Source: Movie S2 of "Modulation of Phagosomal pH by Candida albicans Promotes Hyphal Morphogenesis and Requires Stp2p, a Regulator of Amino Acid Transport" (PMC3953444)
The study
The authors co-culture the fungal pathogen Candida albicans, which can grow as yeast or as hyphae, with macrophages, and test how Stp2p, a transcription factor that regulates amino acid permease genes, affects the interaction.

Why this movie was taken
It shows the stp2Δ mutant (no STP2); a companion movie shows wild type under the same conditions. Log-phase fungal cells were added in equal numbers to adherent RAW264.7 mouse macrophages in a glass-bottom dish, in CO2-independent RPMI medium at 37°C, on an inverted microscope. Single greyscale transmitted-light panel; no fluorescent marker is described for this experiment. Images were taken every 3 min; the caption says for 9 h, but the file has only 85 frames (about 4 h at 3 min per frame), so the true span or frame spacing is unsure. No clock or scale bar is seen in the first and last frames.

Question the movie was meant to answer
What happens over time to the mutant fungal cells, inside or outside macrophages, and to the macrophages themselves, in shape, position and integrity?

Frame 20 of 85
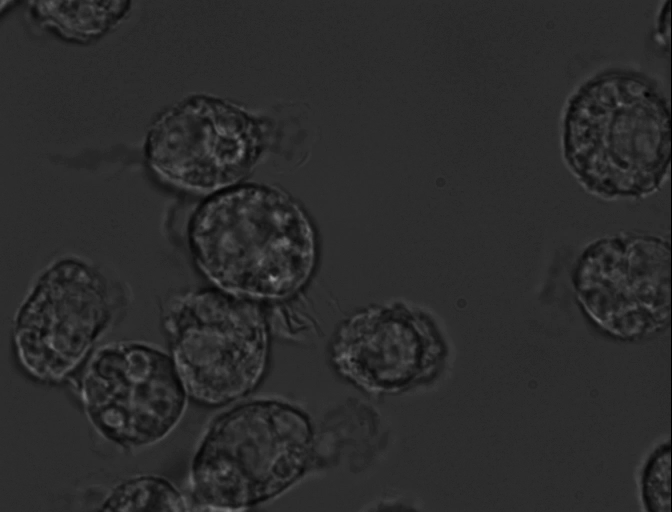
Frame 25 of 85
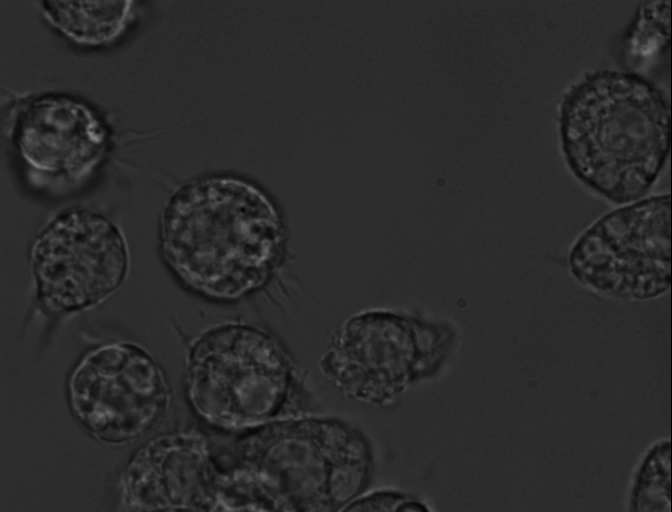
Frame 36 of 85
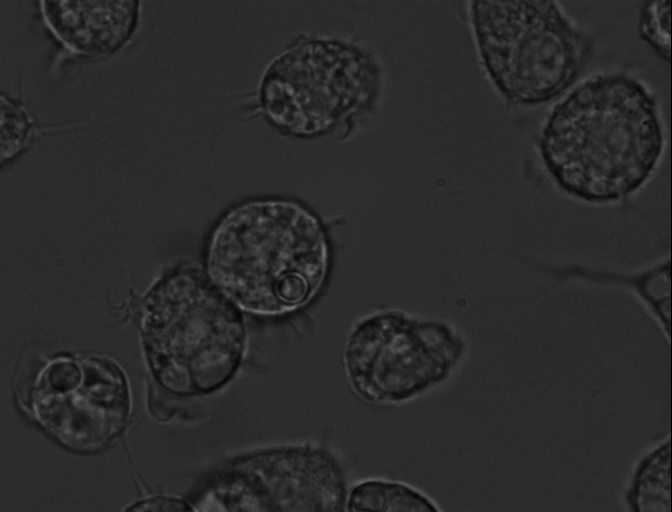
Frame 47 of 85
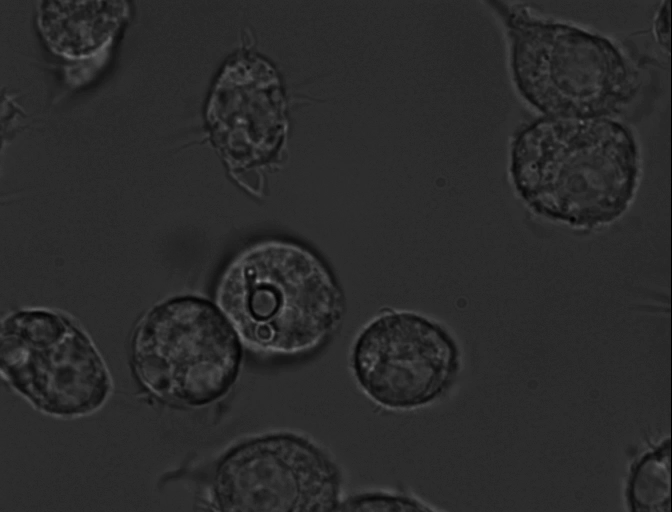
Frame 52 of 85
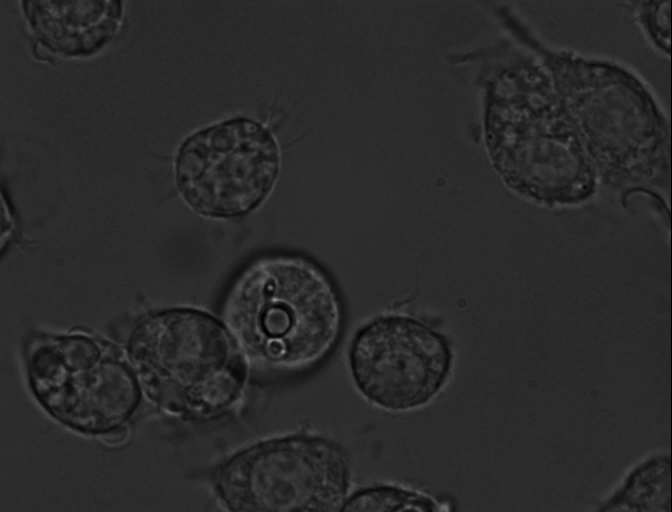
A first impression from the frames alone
Loaded host stays spherical for a very long time before dividing, which may be a mitotic delay. Seen: this cell crawls and is elongated in frames 16-18, is round by frame 20, and stays smooth, round and nearly stationary in the sampled frames through 68. Straight fibres surround it in the earlier part, and it is strongly rounded from about frame 39. It is waisted at frame 70 and two cells are present at 73. Inference: if most of this rounding is mitotic, the phase lasts more than about 1.5 h at 3 min per frame, or longer if the 9 h caption is right. Established: mammalian mitosis commonly takes about an hour or less, and C. albicans hyphae can disturb macrophage division. A compact, non-hyphal cargo might therefore slow mitosis (crowding, spindle checkpoint, ammonia or peptide toxin stress) without blocking it. Non-mitotic rounding before mitosis is the main alternative. The notes report the division but not the delay.

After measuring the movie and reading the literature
Yeast-carrying macrophage stays round long before dividing
One macrophage carrying yeast stayed round for about 50 frames before it split in two, but other round macrophages never divided, so one unlabelled cell cannot show that its division was slow or that the yeast slowed it.

The delay cannot be tested here: there is one divider, no chromatin marker, no empty divider and no verified clock. What is real is the long round phase and the division. The macrophage is elongated at frames 16-18, round by 20, oval at 69, waisted at 70 and two cells at 73, with all refractile bodies in one daughter. Median axis ratio is about 0.95-0.97 and area is steady.

The round phase has two stages. Interior brightness steps from 0.74±0.53 to 3.55±0.53 grey levels at frame 38, without overlap, while the right neighbour stays near zero. I infer that the cell rises into a taller sphere about 31 frames before the furrow. The noisier outside halo shows no such clean step.

Neither stage is proof of mitosis. In the wild-type movie one macrophage is round in sampled frames 26-38 and spreads undivided. In the main movie the left neighbour is broadly round for much of frames 43-85, with a nucleus visible to about 64, and does not divide. A small upper cell that does not divide matches or exceeds the divider's brightness at frames 73, 77 and 78, though only briefly. The left neighbour also reads 3.2 once, where the circle covers pale vacuoles, and drifts to about 2 by the end. So 3 non-dividing cells show roundness or brightness, though none is bright for about 31 frames running. No clear nucleus is visible in the divider in frames 39-62, but pale discs at about frames 50 and 65 are ambiguous and it lies at a different height.

At the stated 3 min per frame the bright stage lasts about 95 min; if 85 frames fill 9 h, about 3.3 h. Either is long for mitosis (established knowledge), but part may be rounded G2. Light exposure or line variability could also slow a cell.

The source-paper passages, Figs 3, 4, 8 and Table 1 say nothing about macrophage division. The nearest paper, Lewis et al., shows C. albicans hyphae making macrophage division fail while a non-hyphal mutant never does; this successful division agrees. Luo et al. describe one-sided sharing of yeast. In Pals1-mutant progenitors, engulfed cells go with longer mitosis, 76 against 55 min, so the general idea is published. What is left as new is one macrophage's long pre-furrow rounding with yeast. I put yeast-caused delay at 10%.

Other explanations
1) Yeast-caused mitotic delay (10%). For: about 31 bright frames before the furrow in a loaded cell. Against: n=1, no matched control, and division completes. 2) Long mitosis for another reason: repeated imaging, CO2-independent medium, large or polyploid cell, cell-line variation (25%). For: it is one of the largest cells in view, about 115 px across, although L is similar (about 100-128 px), so size alone does not single it out. Against: no direct evidence. 3) Normal-length mitosis after a loosely attached, rounded G2 stage (60%). For: 3 non-dividing cells round up or brighten. Against: the brightness is sustained and no clear nucleus is seen. 4) Overlap, fusion or focus artefact instead of division (5%). Against: a continuous frame-by-frame waist and split, with R unchanged.

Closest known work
Nearest: PMC3430961 (opened in full; Lewis 2012), J774.1 macrophages with C. albicans: 35.9% of 147 mitoses failed to divide with live fungus, with hyphae spanning both daughters in all failures; with the non-hyphal efg1Δ mutant division always succeeded. Same: yeast-form cargo allows division. Left as new: length of rounding before the furrow, which it does not report. PMC2535564 (passages opened; Luo 2008): Cryptococcus or bead cargo going to one daughter is a known outcome; no mitotic delay in the passages read. PMC9816111 (passages opened): mouse Pals1-mutant neural progenitors holding engulfed cells take 76 min for mitosis against 55 min without them; it also cites mitotic delay from engulfed cells in tumours. Same: engulfed body with longer mitosis. Differs: cell type, cargo, and a measured control group. PMC4099067 (abstract only): Fusarium hyphae stop macrophages completing mitosis.

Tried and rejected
First contour tracker failed on several frames; replaced. The first track of L was misplaced in 43-49; redone, still imperfect when L is not circular. The outside-halo measure was too variable, since neighbours touch the cell, and shows no clean step, so it does not independently support frame 38. Interior brightness failed as a mitosis-specific marker. Looked for a metaphase plate or nucleus in the divider: none clear; a weak negative. Looked for an empty divider in both movies: 0 found. No on-image clock or matching figure still. Searches for normal RAW264.7 mitosis length and particle-caused delay gave nothing usable.

